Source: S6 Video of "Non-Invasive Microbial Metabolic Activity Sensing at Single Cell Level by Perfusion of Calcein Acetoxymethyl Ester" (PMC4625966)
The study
The authors grow wild-type Corynebacterium glutamicum ATCC 13032 as single-layer microcolonies in microfluidic chambers 1 µm high, at 30 °C. They perfuse medium containing calcein acetoxymethyl ester (CAM, normally 46 µM), to follow metabolic activity in single cells while nutrients are removed or antibiotics added.

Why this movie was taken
It is the iron case of the nutrient-limitation experiments. One chamber is shown, in phase contrast (grey) with what appears to be calcein fluorescence overlaid in blue. Cell esterases convert CAM to fluorescent calcein, so brightness reflects the balance between calcein formation and its loss from the cell. The medium is minimal medium CGXII with 4% glucose; it is switched to the same medium without iron after 3.7 h and back to full medium after 15.2 h. The label at the top names the medium. Frames were normally taken every 8 min; the printed clock runs from 0.0 to 22.4 h. Scale bar 10 µm.

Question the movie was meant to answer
Do growth, division, cell shape and calcein fluorescence change when iron is removed and later returned, and do all cells behave alike?

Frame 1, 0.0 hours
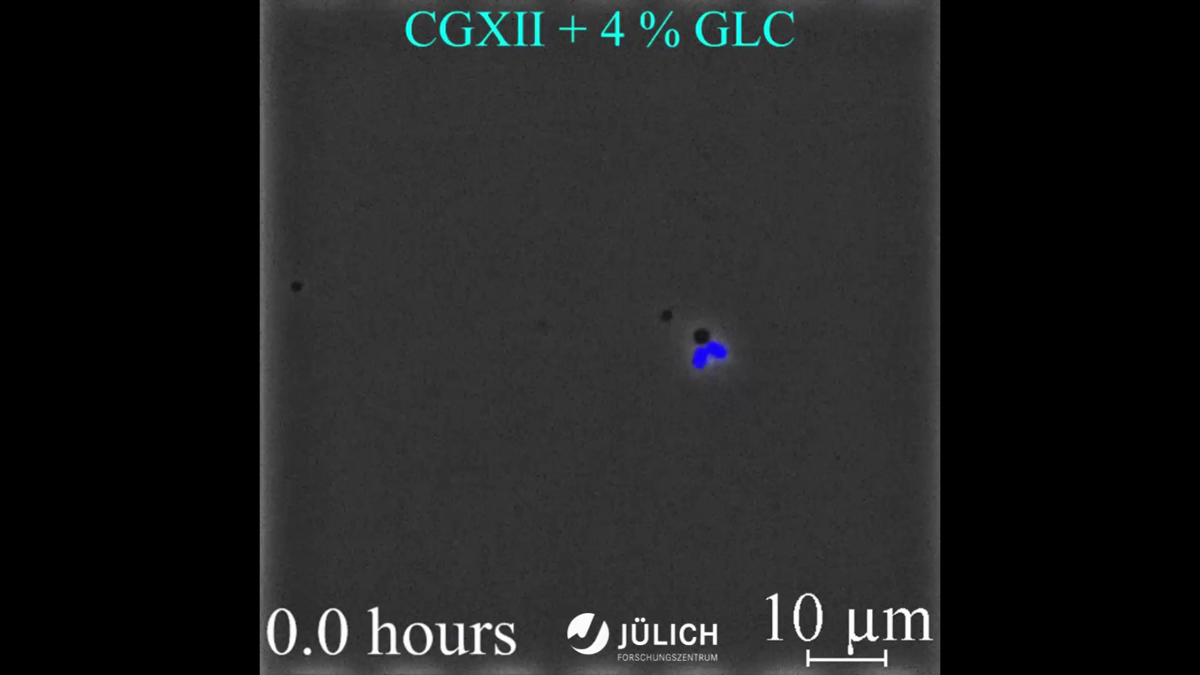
Corynebacterium glutamicum is a rod-shaped, non-motile actinobacterium whose envelope carries an outer mycolic-acid layer. In other work, it builds new wall at its poles, lays down a septum, and its daughters snap apart into a V while still joined at one edge. Two short rods, each roughly 2-2.5 µm long, meet at an angle here, so they are probably sisters from a recent snapping division and the founders of this colony.

Both rods are filled with calcein, so both have taken up CAM, cleaved it with their esterases and kept enough product. They are therefore metabolically active with reasonably intact envelopes, though brightness alone cannot separate fast cleavage from slow export. The overlay looks saturated, so I would not rank one sister above the other. The dark round bodies nearby carry no calcein, and I do not count them as live cells.

With glucose and iron supplied, the pair should be able to grow, but one frame cannot show it. Removing iron will test supply to respiratory cytochromes and iron-sulfur enzymes such as aconitase. Stored iron and dilution among daughters may delay any effect, and iron-regulated repressors (DtxR, RipA) can cut non-essential demand. Restoring iron will test whether any arrest is reversible and shared by all cells.

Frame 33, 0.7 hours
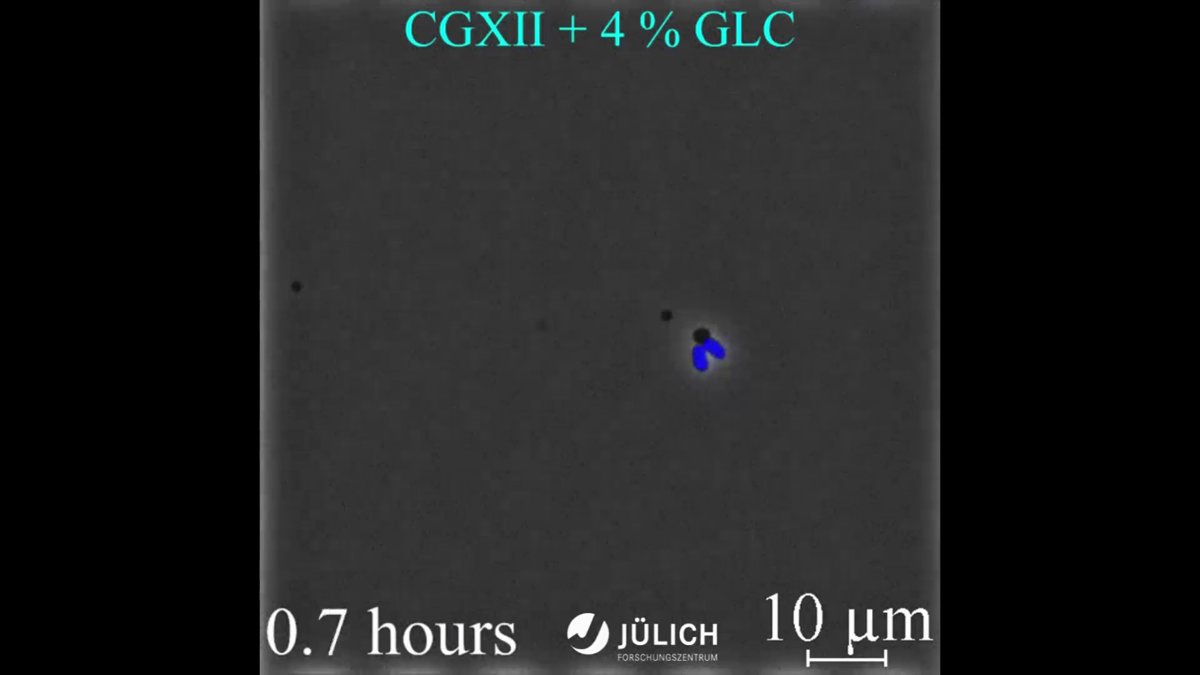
The two rods are elongating on full medium, and neither has divided. Each is now roughly 3 µm long or slightly more, and the tips away from their shared apex reach a little further. In other work, wild-type C. glutamicum in this kind of medium doubles in about 1.2 to 2 h, depending on protocatechuate, the iron chelator, and on culture format (PMC6691914), so slight lengthening without division fits 0.7 h. The gain is only a few tenths of a micrometre, too little to show which poles are inserting new wall.

The pair also folds gradually into a narrower V, with the apex still against the dark body. This supports the sister reading: a remaining envelope link probably acts as a hinge while the cells grow, although pushing against that body could also turn them.

Both sisters remain filled with calcein, but the signal falls by roughly 15%, and probably by more, because the first image was saturated. Growth dilutes calcein, and faster export or weaker CAM supply could add to the loss. In the study's chamber on constant medium (S1) the founders dim early too, so this decline does not require a nutrient change.

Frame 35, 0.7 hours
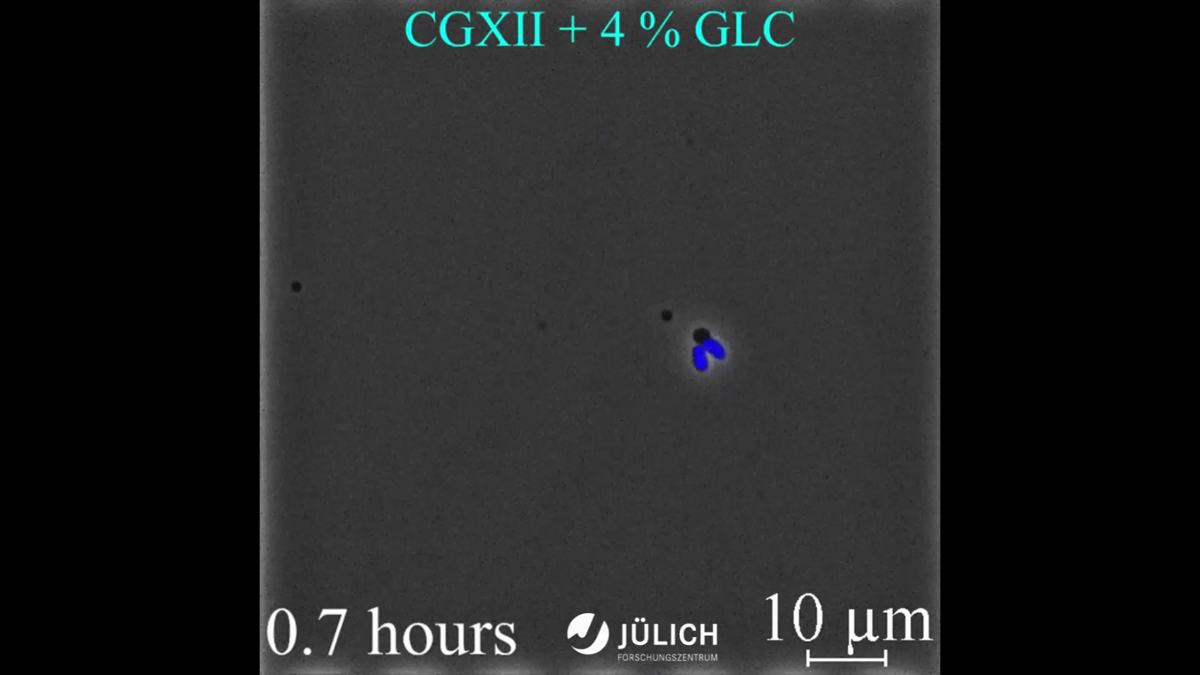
The sisters did not visibly change: the clock still reads 0.7 h, so at most a few minutes have passed, and possibly none. Both rods keep their length of a little over 3 µm, the V stays hinged against the dark body, and neither shows a constriction or a new snap. With a doubling time of over an hour, growth over so short a time would be too small to see, and this stillness is no sign of arrest.

Both cells remain filled with calcein, so esterase cleavage and dye retention probably continue as before on full medium. The slight differences in calcein texture and cell outline here come from image noise, but they do not undo the steady dimming since the start, which is far larger than this noise.

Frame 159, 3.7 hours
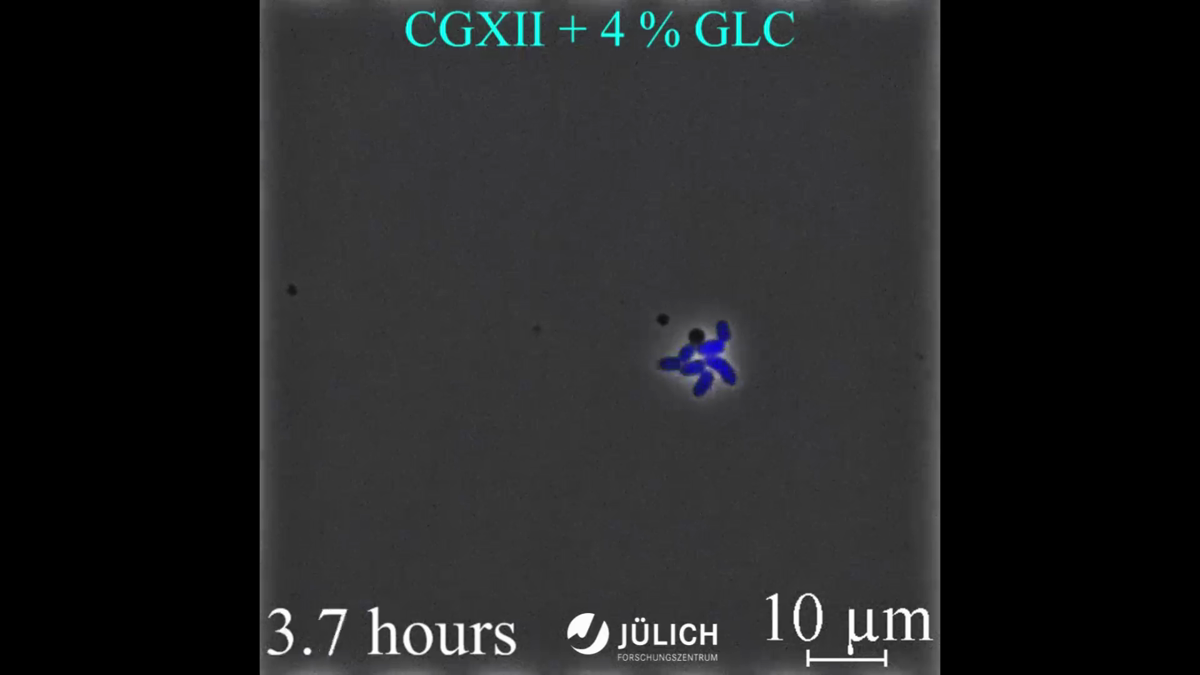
The colony is growing and dividing on full medium, giving the baseline for iron removal. The sisters lengthen until almost parallel at 1.8 h, and by 2.0 h both have divided. Their four daughters splay into a cross with inner ends meeting, as snapping at mid-cell septa would produce. These elongate through 3.1 h, the first divides again by 3.3 h and most by 3.7 h, leaving about seven distinguishable rods, again set at angles. The two rounds are roughly 1.4-1.9 h apart, the cells' combined area doubles in about 1.9 h, and the founders' descendants remain nearly synchronous.

Every rod still contains calcein, but the typical signal has fallen to about half its level at 0.7 h. Since the medium is still full, none of this loss can be assigned to iron. Growth dilutes calcein, and export or a weakening CAM supply could contribute. The signal has also become uneven: several cells, especially those on the left, are dimmer than those near the centre. Daughters may differ in esterase activity or export, though glow from neighbours could brighten the centre. Cell-to-cell variation thus exists before starvation, so later brightness differences alone will not prove an iron response.

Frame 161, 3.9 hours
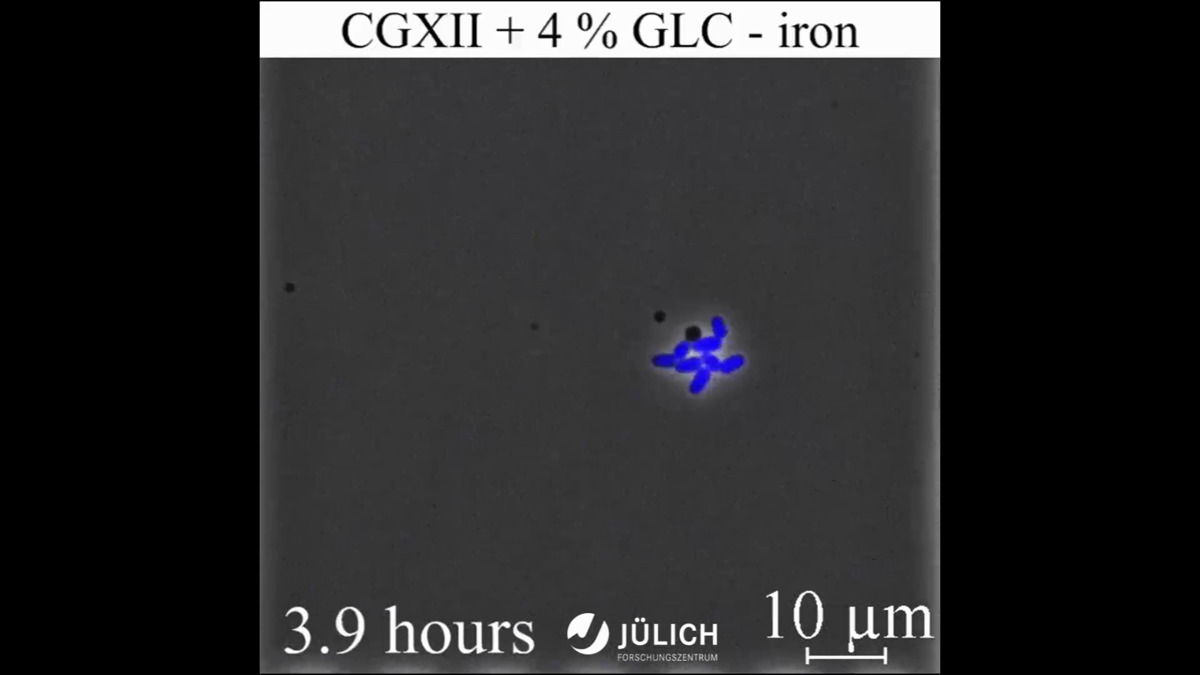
The colony completes its third division round within about 0.2 h of losing external iron. The long, slightly bent rod at the right side, the one still undivided at 3.7 h, has snapped: its outer daughter has swung outward by a wide angle, while the inner daughter stays against the colony centre. This makes eight distinguishable rods, as expected from two founders dividing three times. Its septum was probably already built on full medium, so this snap shows that late separation can finish, not that growth is independent of iron. The other rods keep their shape and lengthen little, if at all.

Calcein roughly doubles in one imaging step and becomes more even, with the previously dim cells on the left gaining most visibly. All cells brighten together, before iron-containing enzymes are likely to be depleted, while the cell outlines stay equally sharp, so focus is not the reason. Chambers of the same study that lose only protocatechuate (S5) or glucose (S11) brighten at this same time. The rise therefore belongs to the medium change, probably fresher or richer CAM, and does not report iron loss.

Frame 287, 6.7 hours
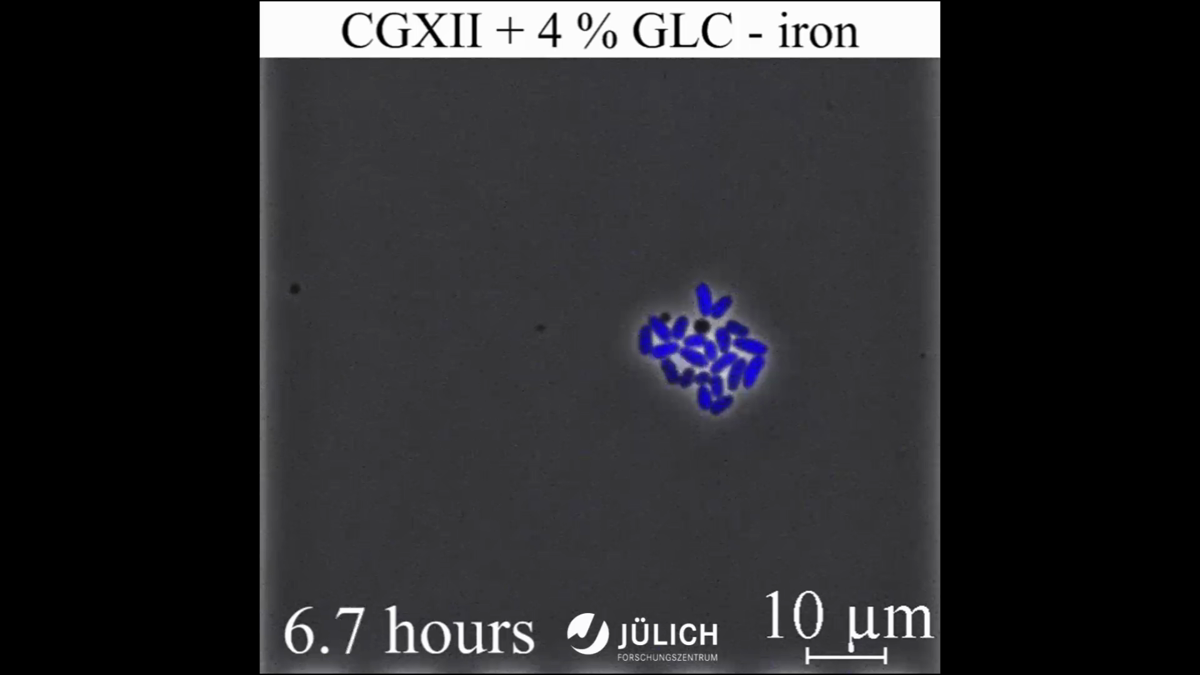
The colony keeps growing and dividing through about 3 h without external iron, rising from eight to 21 rods. That is about one doubling every 2 h, so iron loss has not yet visibly limited division. Elongation may be the first to feel it: the cells' combined area doubles about every 1.8 h until 5 h and about every 2.5 h afterwards, though so few cells make this only a hint. Stored iron and existing iron enzymes, shared among daughters, probably sustain growth. Most cells of the fourth round divide by about 5.7 h, and some descendants divide again by 6.7 h. Cell shape also looks normal: short newborn pairs sit in Vs beside longer rods.

Division timing is spreading, however: the pair above the large dark body, born by 5.2 h, lengthens without dividing, while cells at the lower edge separate again. Ordinary variation could explain this.

Calcein falls back by about a quarter by 4.6 h and a third by 5.7 h, so the brightening at 3.9 h was transient, as expected if the medium change had briefly raised CAM. Every rod stays labelled, but a lower-left lineage remains dimmer across divisions, suggesting inherited differences in esterase or export activity, though no link to iron is established.

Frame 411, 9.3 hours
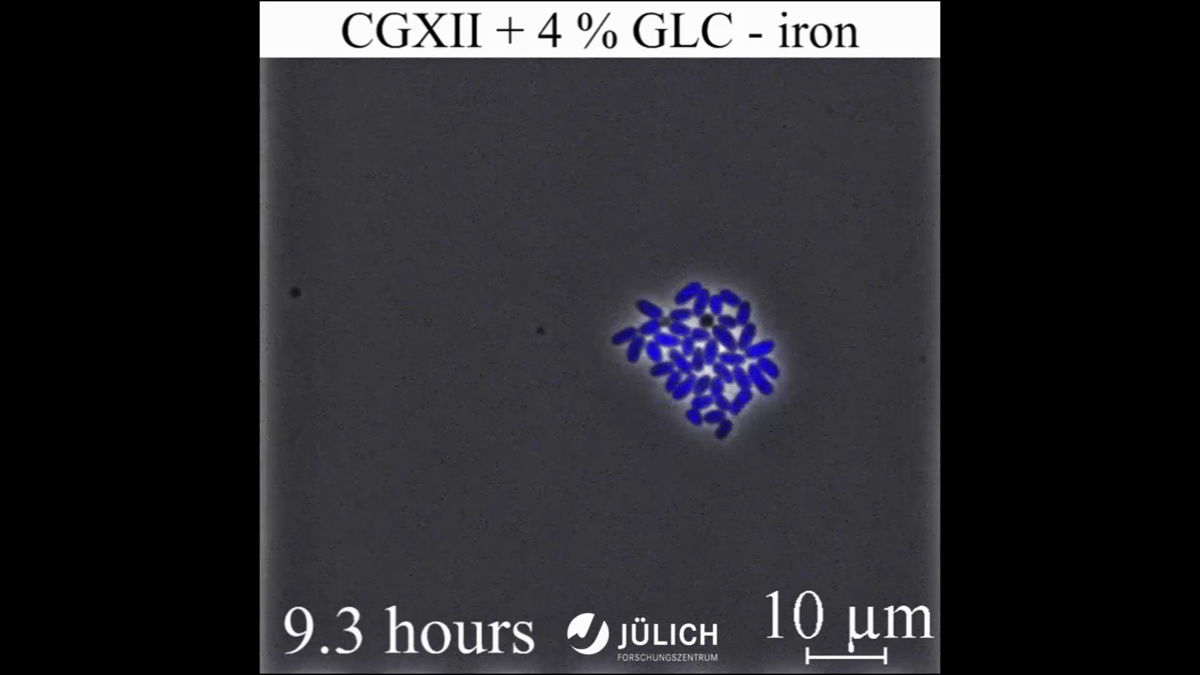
The colony is still proliferating at 5.6 h without external iron, but its growth has clearly slowed. It goes from 21 to about 38 rods, and most of the divisions fall before 8.0 h. By 7.1 h the pair above the large dark body, several left-side rods and the long right-side rods have all divided, so that pair's earlier delay was ordinary variation. From 8.4 to 9.3 h only a few more cells divide.

The cells' combined area rises by only about half over these 2.6 h, a doubling time above 4 h against about 2 h before, and it lengthens to about 6 h by 9 h. Division has therefore outpaced elongation, and the average rod is about 15% smaller. Because this is slower cell growth and not just fewer divisions, a lull between partly synchronous rounds cannot explain it. Iron carried over from full medium is probably being diluted until respiration or iron-sulfur enzymes limit biosynthesis.

All rods retain calcein, so slower growth has not meant loss of esterase activity or envelope integrity. The lower-left lineage no longer stands out as dim by 8.9 h, which weakens my suggestion of a stably inherited difference.

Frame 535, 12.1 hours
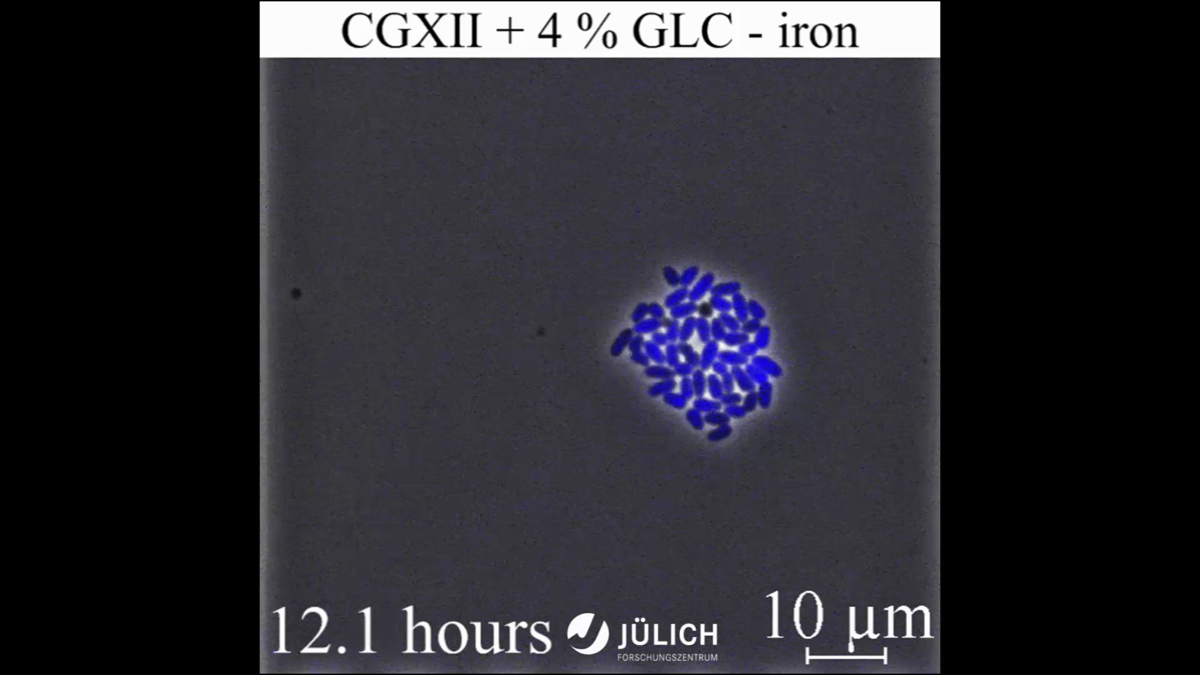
The colony is now growing very slowly without iron, though it has not stopped. It rises from about 38 to about 50 rods in 2.8 h, and the cells' combined area gains only a fifth or so, a doubling time near 10 h. Several rods divide by about 9.8 h, including the upper-left one and the topmost one, whose daughters each form a V. Later divisions are sparse, and the outermost left rod and the lowest rods stay undivided. Dilution of iron carried over from full medium is probably restricting respiration or iron-sulfur enzymes. Rods still snap normally, but they are smaller: the average cell area is about a fifth below that at 6.7 h, because division has kept running a little ahead of elongation.

Calcein is retained throughout but diverges between cells: the outermost left rod and several top and bottom edge cells dim, while a right-edge group stays bright. The typical cell holds roughly steady, so slow growth has not brought a general loss. Neighbour glow may favour the centre, but the bright edge cells show that position alone does not explain this. Dim cells probably cleave less CAM or lose calcein faster; an iron link remains unproven.

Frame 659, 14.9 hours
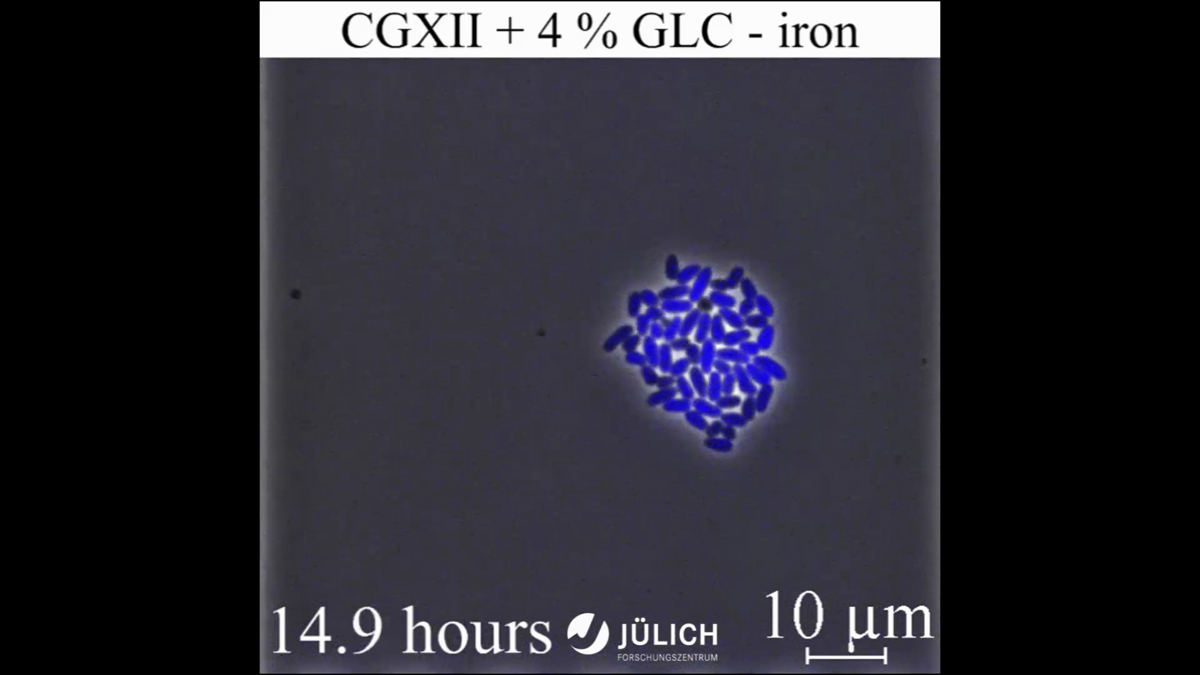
The colony is still growing slowly after more than 11 h without external iron. It goes from about 50 to about 56 rods, and its footprint expands by only about 17% in 2.8 h, compared with a doubling every 2 h or so early on. Crowding is an unlikely reason: in the same study, colonies of this size and far larger keep growing on constant medium (S1) or without protocatechuate (S5). Iron per cell is probably now too low to sustain full respiration and iron-sulfur enzyme activity.

Cells do not all respond alike. Two left-side rods below the outermost one have separated by 12.8 h, a rod just above the lowest cell divides by 14.0 h into two very short daughters, and an upper-right rod snaps into a V by 14.9 h, while the outermost left rod lengthens without visibly separating. Septation and snapping therefore still work, and no branching or lysis appears: every rod keeps calcein and its dark outline.

The rods differ widely in brightness: the late-born pairs are dim while the right-edge group stays bright. Lower net dye accumulation could explain this, although such small cells also gather less signal.

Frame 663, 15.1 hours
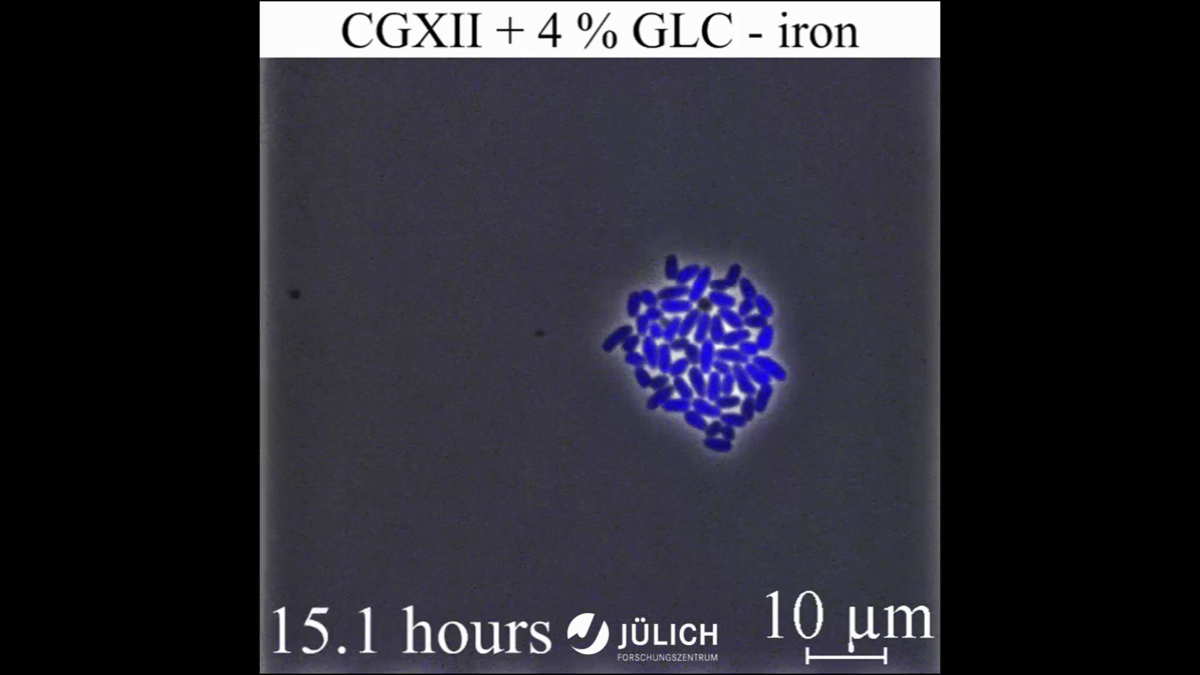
The colony is at the end of its iron-free period, still about 56 rods with almost the same footprint, and is the baseline for judging recovery. A gain too small to see over about 0.2 h does not by itself show arrest, since even slow growth would add little in that time.

Local movement continues, however. In the upper-right pair the outer daughter swings more upright, sharpening the V, so its envelope hinge probably still holds the sisters together as they settle. At the lower-left edge, one rod turns more steeply and a neighbour shifts outward, perhaps the start of another snap, although pushing by neighbours could do the same.

All rods retain calcein, so iron depletion has not abolished net dye accumulation. Upper and lower-left edge cells remain dimmer than the right-edge group. If returned iron relieves a growth limit, elongation and then division should quicken. Whether dim and bright cells recover equally remains to be seen.

